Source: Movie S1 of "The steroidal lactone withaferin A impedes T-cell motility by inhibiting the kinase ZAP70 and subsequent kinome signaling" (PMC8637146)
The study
The authors test how withaferin A (WFA), a plant-derived steroidal lactone, affects human T-cells interacting through their integrin LFA-1 with its ligand ICAM-1, and look for the proteins and kinases involved.

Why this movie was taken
It is the untreated control for a flow-chamber assay; Movie S2 is the WFA-treated counterpart. Primary T-cells (blood T-lymphocyte blasts from human donors, expanded in IL-2) were pumped through a Cellix biochip channel coated with recombinant ICAM-1-Fc over anti-human IgG, at a shear stress of 0.5 dyne/cm2. Single greyscale panel from a Nikon Eclipse Ti microscope; no fluorescent marker is mentioned. According to the methods, adherent cells are in focus, while flowing or non-adherent cells remain out of focus. One frame per second over 5 min; the file repeats frames (1533 frames, about 310 distinct). No clock, scale bar or treatment label is visible in the frames checked; the untreated identity comes from the supplement text.

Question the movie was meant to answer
How do untreated T-cells behave on an ICAM-1-coated surface under continuous flow, in terms of adhesion and migration?

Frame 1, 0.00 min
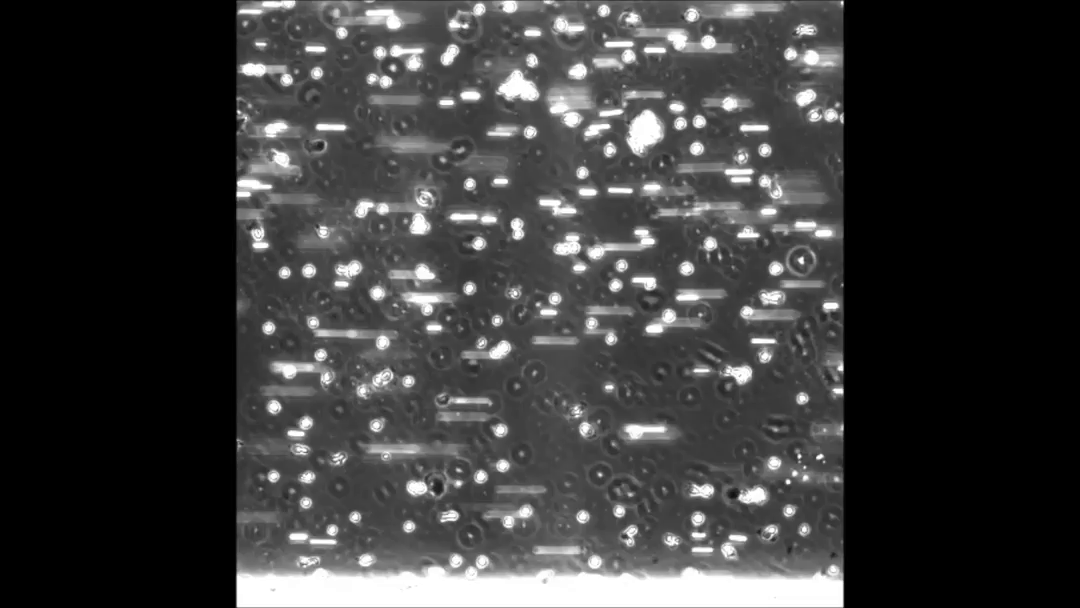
Human T-lymphocyte blasts are being carried over a surface whose specific ligand is ICAM-1, so a passing cell must hold on mainly through its integrin LFA-1. From other work, LFA-1 switches from a bent, low-affinity form to an extended, high-affinity one when talin and kindlin-3 engage its β2 tail. Bound LFA-1 links ICAM-1 to the actin cortex, and pulling by flow and actin can strengthen that link. An attached T-cell can then polarise, with a leading lamellipodium and a trailing uropod, and crawl while continually making and releasing bonds. In the body, this lets T-cells arrest on vessel walls and patrol before leaving the blood. Here the untreated cells set the baseline for WFA: how many stick, and whether they crawl.

The population is already mixed. Many cells are sharp, round and unsmeared, so they are at the surface and held or moving very slowly, while others streak along the flow axis during the exposure. The short, bright streaks are probably slower cells near the surface, and the long, faint ones faster cells higher up. Most sharp cells are still compact, suggesting early or weak attachment; a few are elongated or irregular, perhaps starting to polarise. Some cells are clumped together. One frame cannot show firm adhesion or migration.

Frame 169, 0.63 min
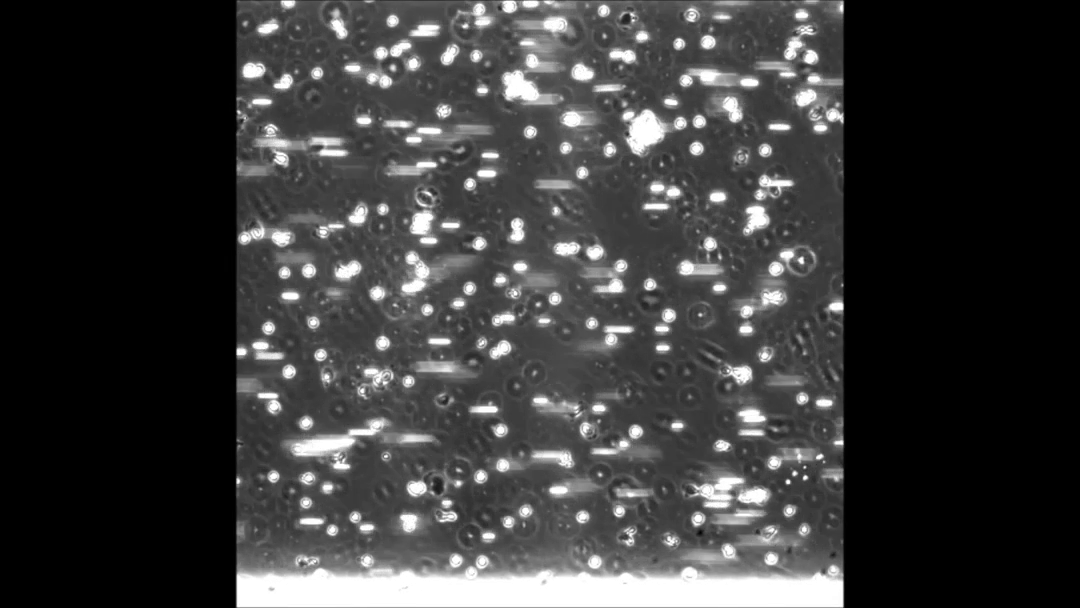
Many of the round T-cells prove to be firmly held: they keep the same positions and the same neighbours for 38 s while other cells stream past. Compact shape therefore does not mean weak attachment, as I suggested earlier. Enough bonds, probably LFA-1 to ICAM-1, must share the drag that one bond dissociating within seconds would struggle to resist alone, though without a blocking control nonspecific sticking remains possible.

Capture is brisk: about a dozen cells or small clumps stop and stay. A clump and then a single cell lodge near the upstream margin, and others stop against already adherent cells. Each newcomer appears in one step and does not roll on. Most cells still pass without stopping.

The first spreading is already under way in a few irregular cells: one below centre loses its bright body and becomes a dark, pointed shape by about 0.57 min, probably as actin pushes membrane out over new LFA-1 contacts. Crawling is not evident. T-cells migrating on ICAM-1 without flow moved at about 13–17 µm/min in other work [PMC2994845], so they would have covered about a cell diameter by now, yet the tracked round cells neither spread nor shift.

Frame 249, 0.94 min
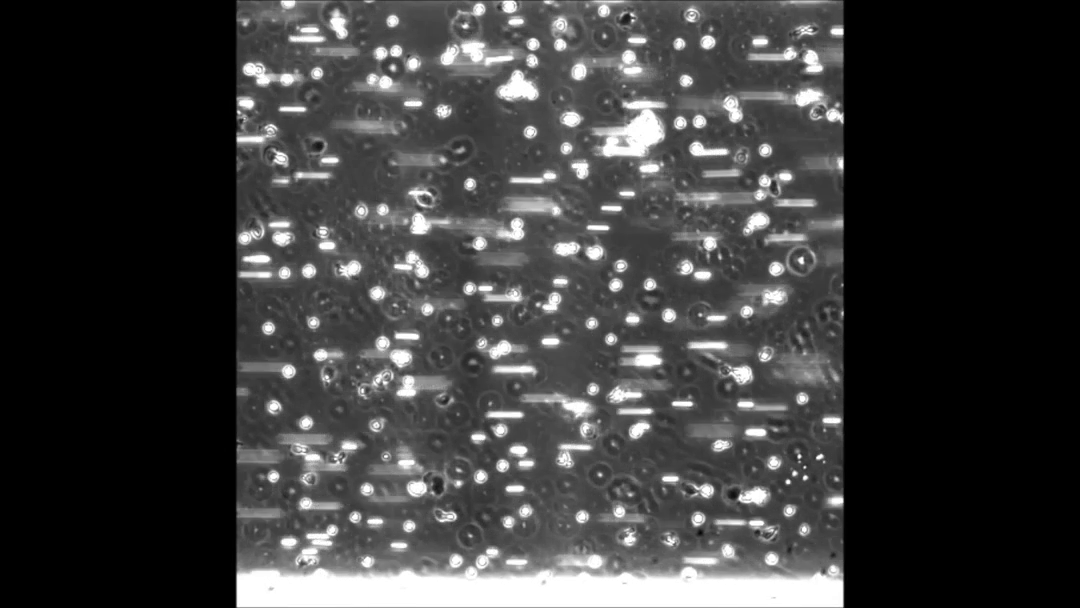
The T-cells keep accumulating on the ICAM-1, and most stay put: round cells tracked earlier hold the same places after nearly a minute under flow. About five more arrests occur in these 18 s. In the lower left of the population, a small clump arrives at about 0.8 min beside an adherent cell and remains, as does a newly stopped single cell. Most others still stream by, so capture remains selective or simply improbable per pass.

Spreading reaches another cell. One anchored cell, compact and bright-rimmed until about 0.74 min, loses its bright halo by 0.83 min and stays darker and irregular. In phase-type contrast this suggests flattening, probably as LFA-1 bonds and actin-driven protrusion enlarge its contact. The change overlaps with another cell passing or colliding, so deformation or partial detachment remains possible. Meanwhile the irregular cell below centre that flattened earlier stays dark and pointed.

Neither has moved away. Adhesion is well established; directed crawling is not yet shown.

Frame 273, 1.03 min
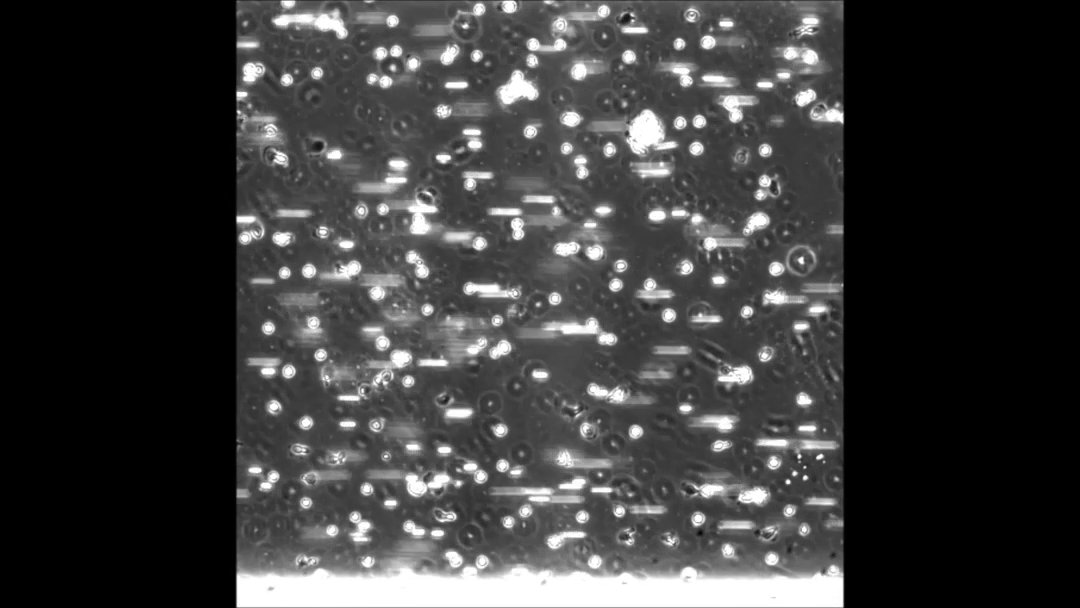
Capture continues even in these 5 s. A clump joins attached cells in the upper left at about 0.95 min and stays, and a single cell stops near the channel edge at about 0.99 min and also stays. The T-cells attached earlier simply hold on, with no new spreading, crawling or clear detachment. Even the largest clump stays, although it probably projects into faster flow and bears more drag than a single cell. Its contact with the surface, and the cell-cell bonds within it, must share that load. Activated T-cells can bind each other through LFA-1 and ICAM-1, but this movie cannot identify those bonds.

Contact alone does not ensure capture. At about 0.95 min a passing cell overlaps a round adherent one and is gone by 0.98 min, leaving the adherent cell in place. The encounter may have been too brief for enough bonds to form, or the cell may have passed above it.

This interval says little about migration: at 10 µm/min, a T-cell would crawl less than 1 µm.

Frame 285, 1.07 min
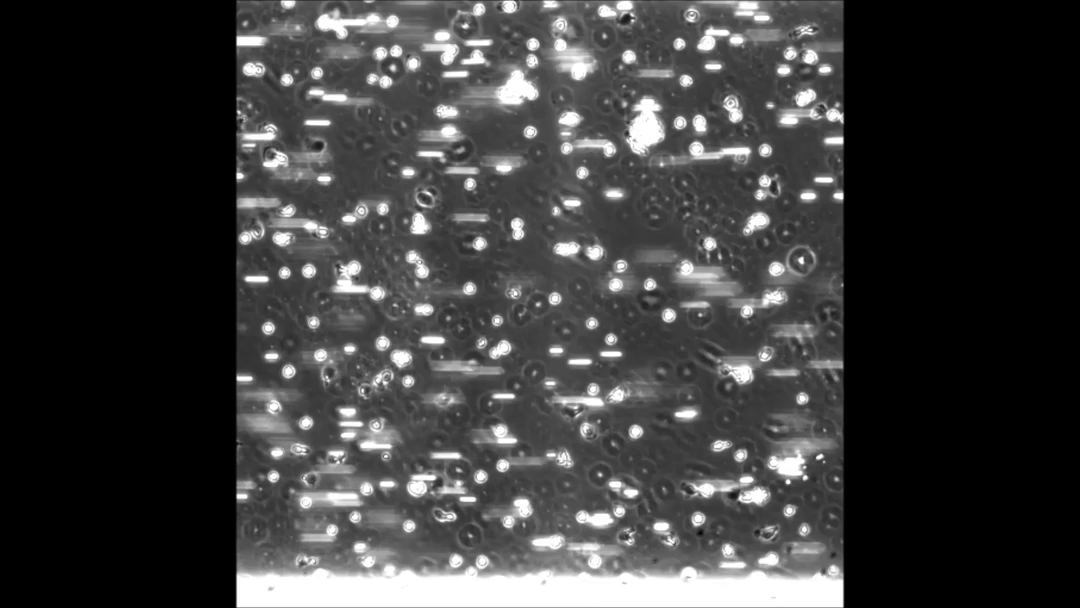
The T-cells' adhesion is essentially unchanged over these two seconds or so. The round cells, the dark irregular cells and both large clumps hold their places under continuing flow, with no measurable crawling or spreading. Such a short interval only shows that attachments already made are surviving, probably through many LFA-1 bonds that break and re-form without the whole contact failing.

Passing T-cells again meet anchored ones without necessarily being caught. Just downslope of the irregular pair in the lower left of the population, a small group overlaps a round cell at about 1.04 min and is gone at the next time point, leaving that cell in place. At the end, a hazy streak covers a dark irregular cell nearby, so I cannot tell whether that cell has changed or detached.

A bright clump has just appeared at the lower right, and a sharp round cell nearby looks new. Neither has been followed long enough to count as a stable arrest.

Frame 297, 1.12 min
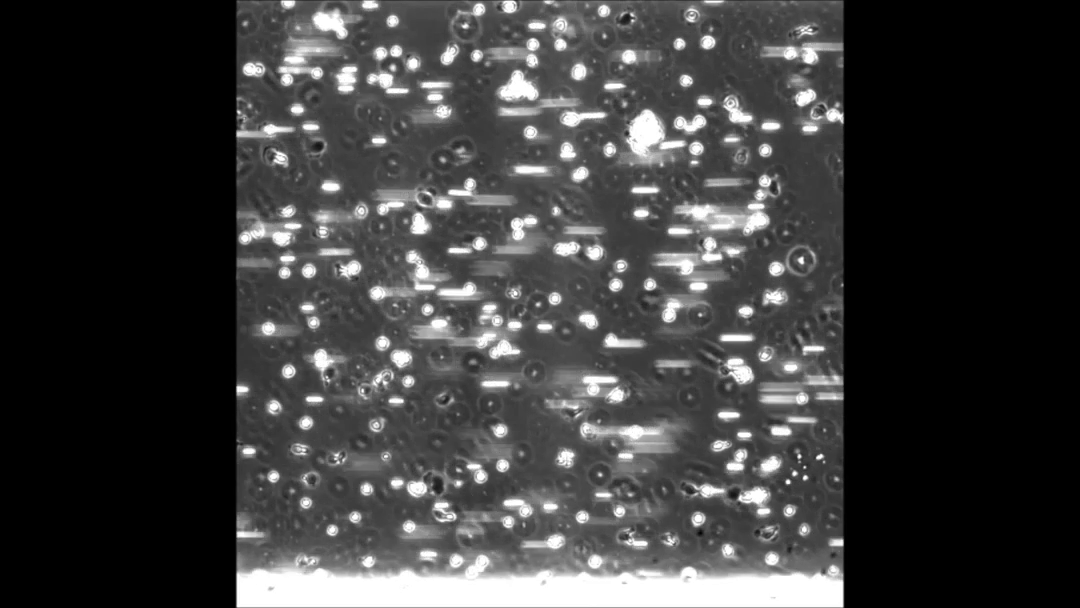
The attached T-cells keep their hold over these 3 s, with no clear crawling or spreading, so bond turnover under them is still not costing them the whole contact. The bright clump I noted at the lower right was only passing: it is gone a second later, leaving tiny specks. The sharp round cell near it, by contrast, keeps its place at every new moment, so it now looks like a real arrest, as does a small irregular cell near the upstream margin. The dark irregular cells in the lower left, one of which had been hidden by a streak, are still attached.

Near the left-centre, a neighbour touching or overlapping a round cell is gone at the next time point while the round cell stays, again showing that proximity alone does not ensure arrest.

The many dim, defocused rings also hold their places, as they have since the first moment. They are probably cells or marks held at another height, perhaps on the opposite channel wall, so out-of-focus does not always mean flowing, and they do not belong in the count of arrests.

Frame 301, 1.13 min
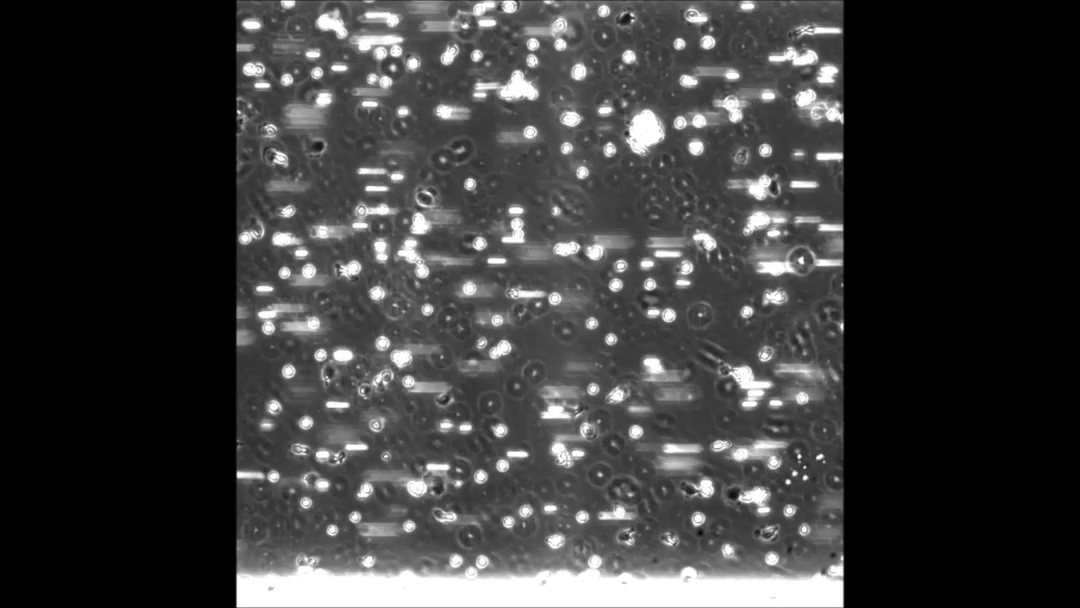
The attached T-cells held on through another second of flow, with no clear crawling, spreading or detachment, while the pattern of streaming cells around them changed almost completely. This suggests that unattached cells cross much of the field within about a second, leaving LFA-1 little time to engage ICAM-1 before a cell is carried on.

In the right half of the field, several round cells that had streaks or other cells overlapping them are now clear and in the same places, including two near the centre and one lower down. If those passing cells touched them, the contact neither dislodged the anchored cell nor held the passing one. The large clumps and the irregular cell with the tapered end also keep their positions.

A bright, short doublet has appeared above the lower-centre cells, and extra bright material lies against an adherent cell farther up; either could be passing, so neither counts as an arrest yet.

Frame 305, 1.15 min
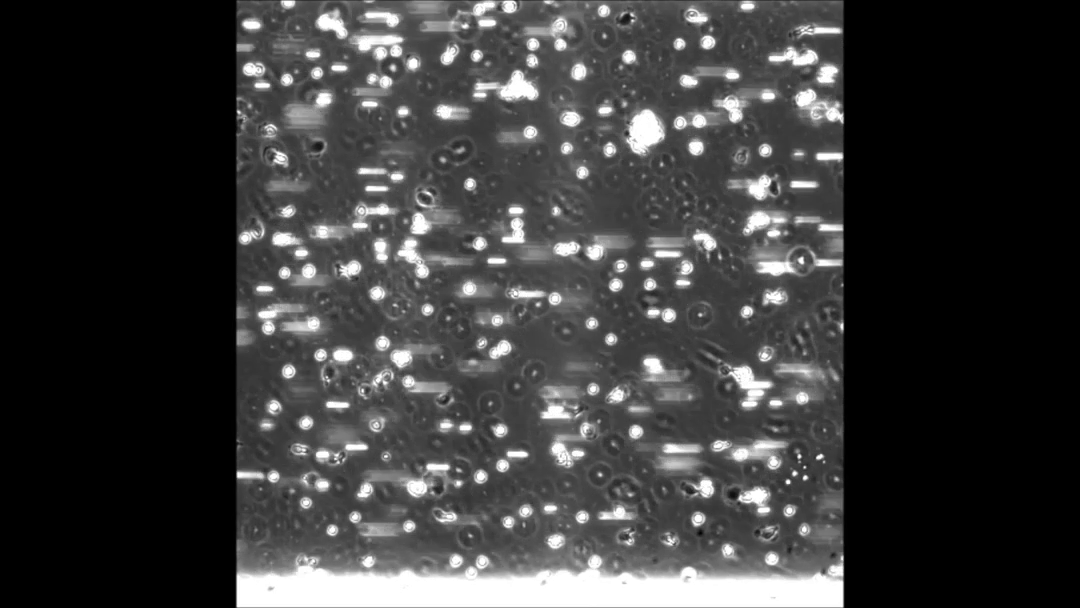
The T-cells show no new behaviour here. Even the streaks of cells carried by the flow are unchanged in position and length, which freely moving cells could not manage, so this is the same recorded instant repeated rather than a pause in flow or a sudden arrest. The unchanged positions of the round cells, dark irregular cells and clumps therefore add no evidence that LFA-1 bonds are holding, and they say nothing about crawling or spreading.

The bright doublet above the lower-centre cells and the material against the adherent cell farther up also remain unresolved. Their persistence here cannot count as capture, and only a newly recorded moment can show whether they have attached or are passing.

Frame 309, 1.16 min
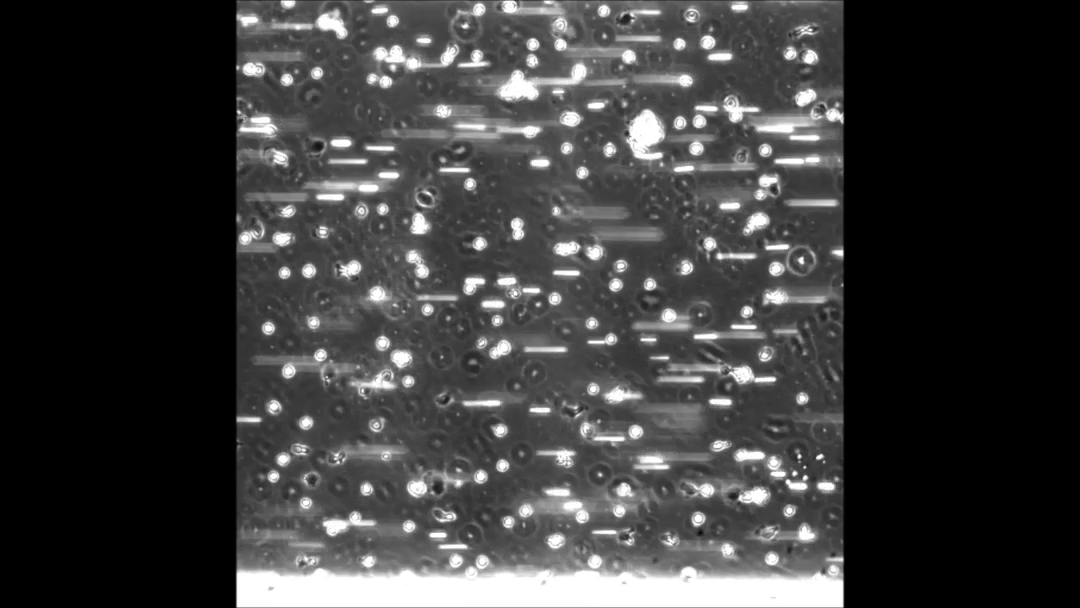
The attached T-cells keep their grip while unattached cells are replaced twice over, at two genuinely new recorded moments. The round cells, the large clumps, the dark irregular cells and the cell with the tapered end all hold their places, with no clear crawling, spreading or detachment.

Both unresolved candidates were probably only passing. The bright doublet above the lower-centre cells is gone at the first new moment. The material against the adherent cell farther up clears by the second, leaving that cell where it was. Brief proximity again fails to become arrest, probably because too few LFA-1–ICAM-1 bonds formed to resist the drag.

Beside the large ringed cell toward the right, a sharp round cell reappears from under a streak; it has been held there since the start, so it is no newcomer. Two more round cells, one lower right of centre over a group of defocused rings and one at lower left, appear only at the last moment. Those spots were empty before, so they are candidates for new arrests, not yet proven.

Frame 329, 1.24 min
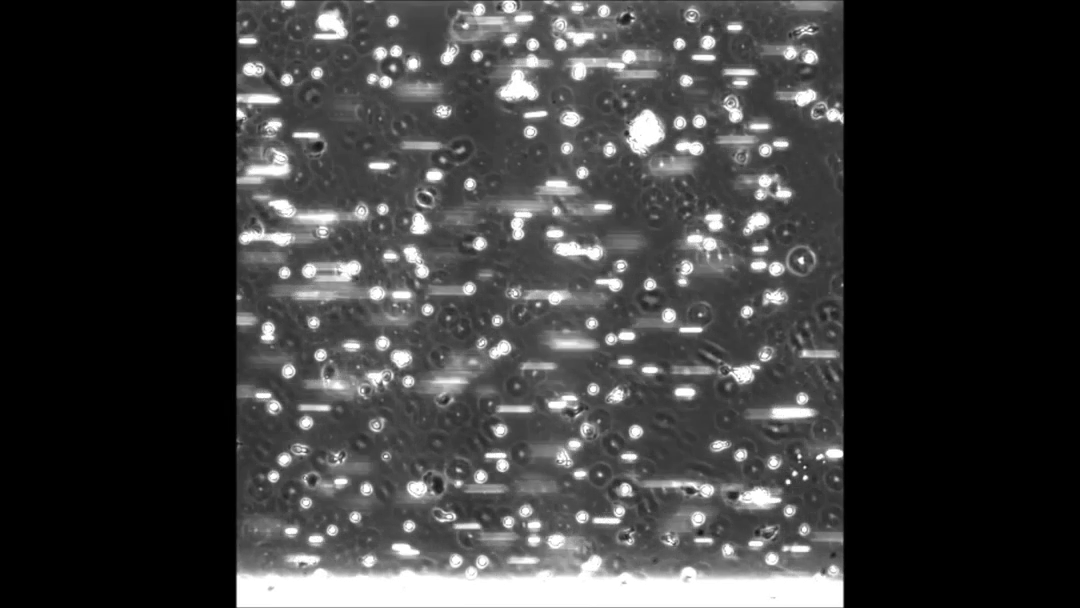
The T-cells captured on ICAM-1 keep resisting the drag, and two recent arrivals now look like real arrests. The round cell lower right of centre, over the defocused rings, and the one at lower left stay put through each new moment, over about 4 s, while the streaming cells around them are replaced each time. That is long enough to rule out a simple pass. Both spots were empty until about 1.16 min and neither cell rolled into place, so arrest was abrupt. Probably several LFA-1–ICAM-1 bonds now share each load.

The older round cells, large clumps and dark irregular cells also hold. Streaming cells repeatedly overlap the spiky cell and its round neighbours at left without displacing them. Just to the right of these, extra bright material lies against the upper cell of an attached pair at the end, but its outline has varied from moment to moment, so it may be passing.

No cell clearly spreads or crawls. At 10 µm/min it would have moved under 1 µm, so migration remains untested here.

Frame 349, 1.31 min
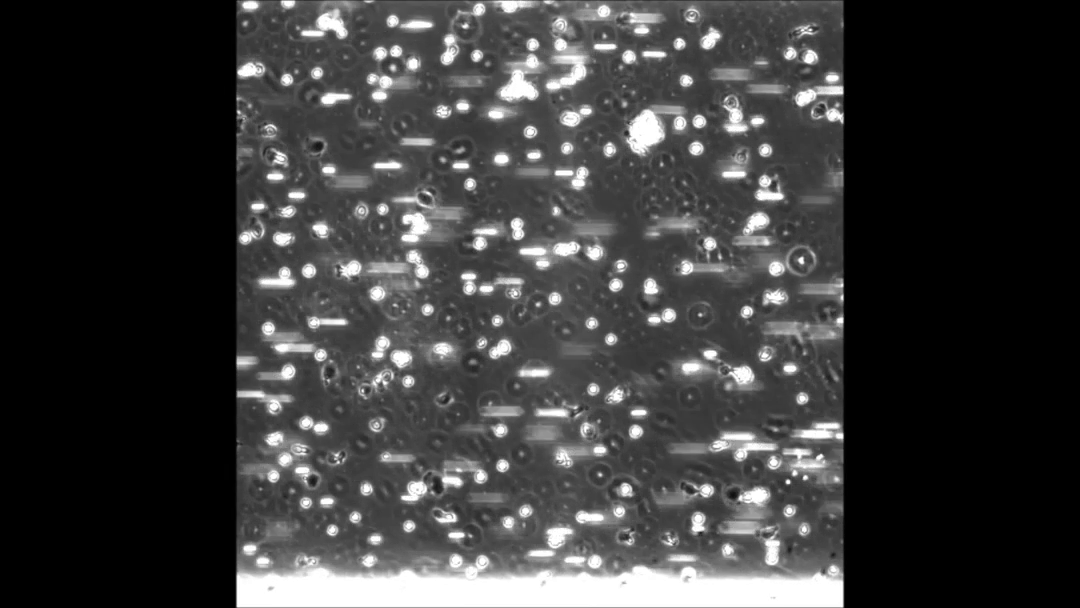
The T-cells already held on ICAM-1 keep their attachments through another 4 s of drag. The two arrivals of about 1.16 min, lower right of centre and at lower left, also stay, now for about 9 s, which strengthens the case for arrest, probably on several LFA-1–ICAM-1 bonds.

The bright material against the upper cell of the attached pair at left was only passing: the cell is now clear and in the same place. In the lower right, a passing cell touches or overlaps a round adherent one at about 1.28 min and is gone a second later, so contact again does not become capture.

Also in the lower right, two dark irregular bodies stay beside bright cells. One was brighter and more compact in the first moments and has become dark and broader while keeping its place, so gradual flattening is the likelier reading there; damage cannot be excluded for either.

A bright irregular cell near the upstream margin is new from about 1.28 min, and another bright body left of centre from about 1.25 min; both need following. No cell clearly crawls, and 4 s remains too short to test migration.

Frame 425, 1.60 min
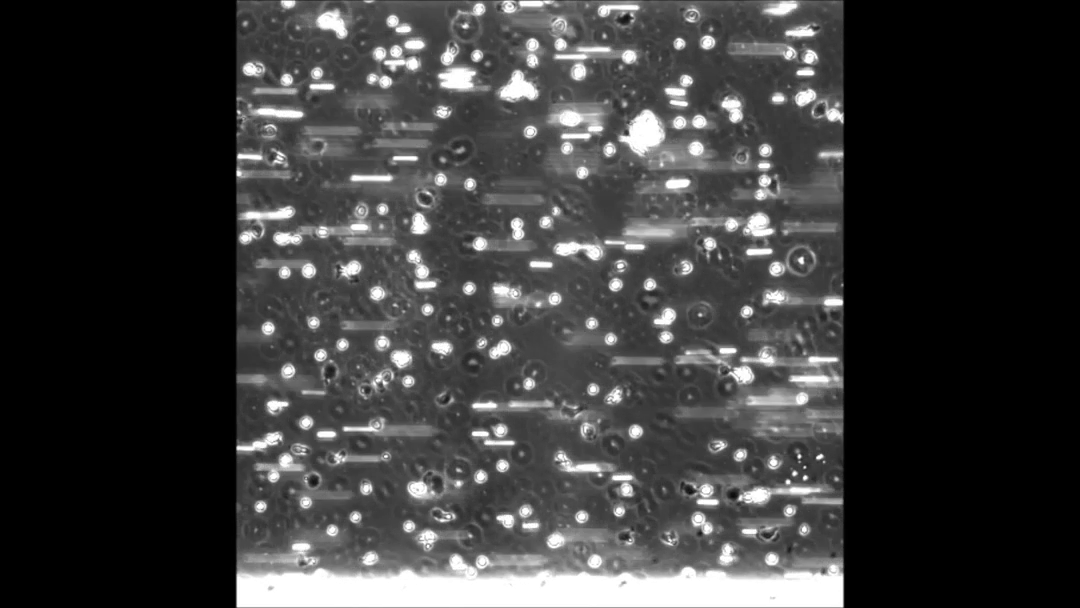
The anchored T-cells keep resisting drag, and capture around them runs fast: about eleven cells or small clumps stop and stay within these 17 s, spread across the field. In the lower right, a small round cell stops just below an adherent one by about 1.41 min and stays beside it while the streaming cells are replaced. A small irregular clump settles at the lower left at about 1.48 min, and several single cells stop with no close neighbour, so a neighbour is not required for LFA-1 to gather enough ICAM-1 bonds. The two arrivals of about 1.16 min still hold after about 26 s, so their arrest looks secure.

Also in the lower right, a dark irregular body looks broader and darker from about 1.41 min, perhaps flattening, though flow could simply be tilting it.

At 10 µm/min, a T-cell would crawl about 3 µm in these 17 s, yet the tracked round cells keep their places. With the earlier intervals, this favours stationary adhesion over brisk migration so far.

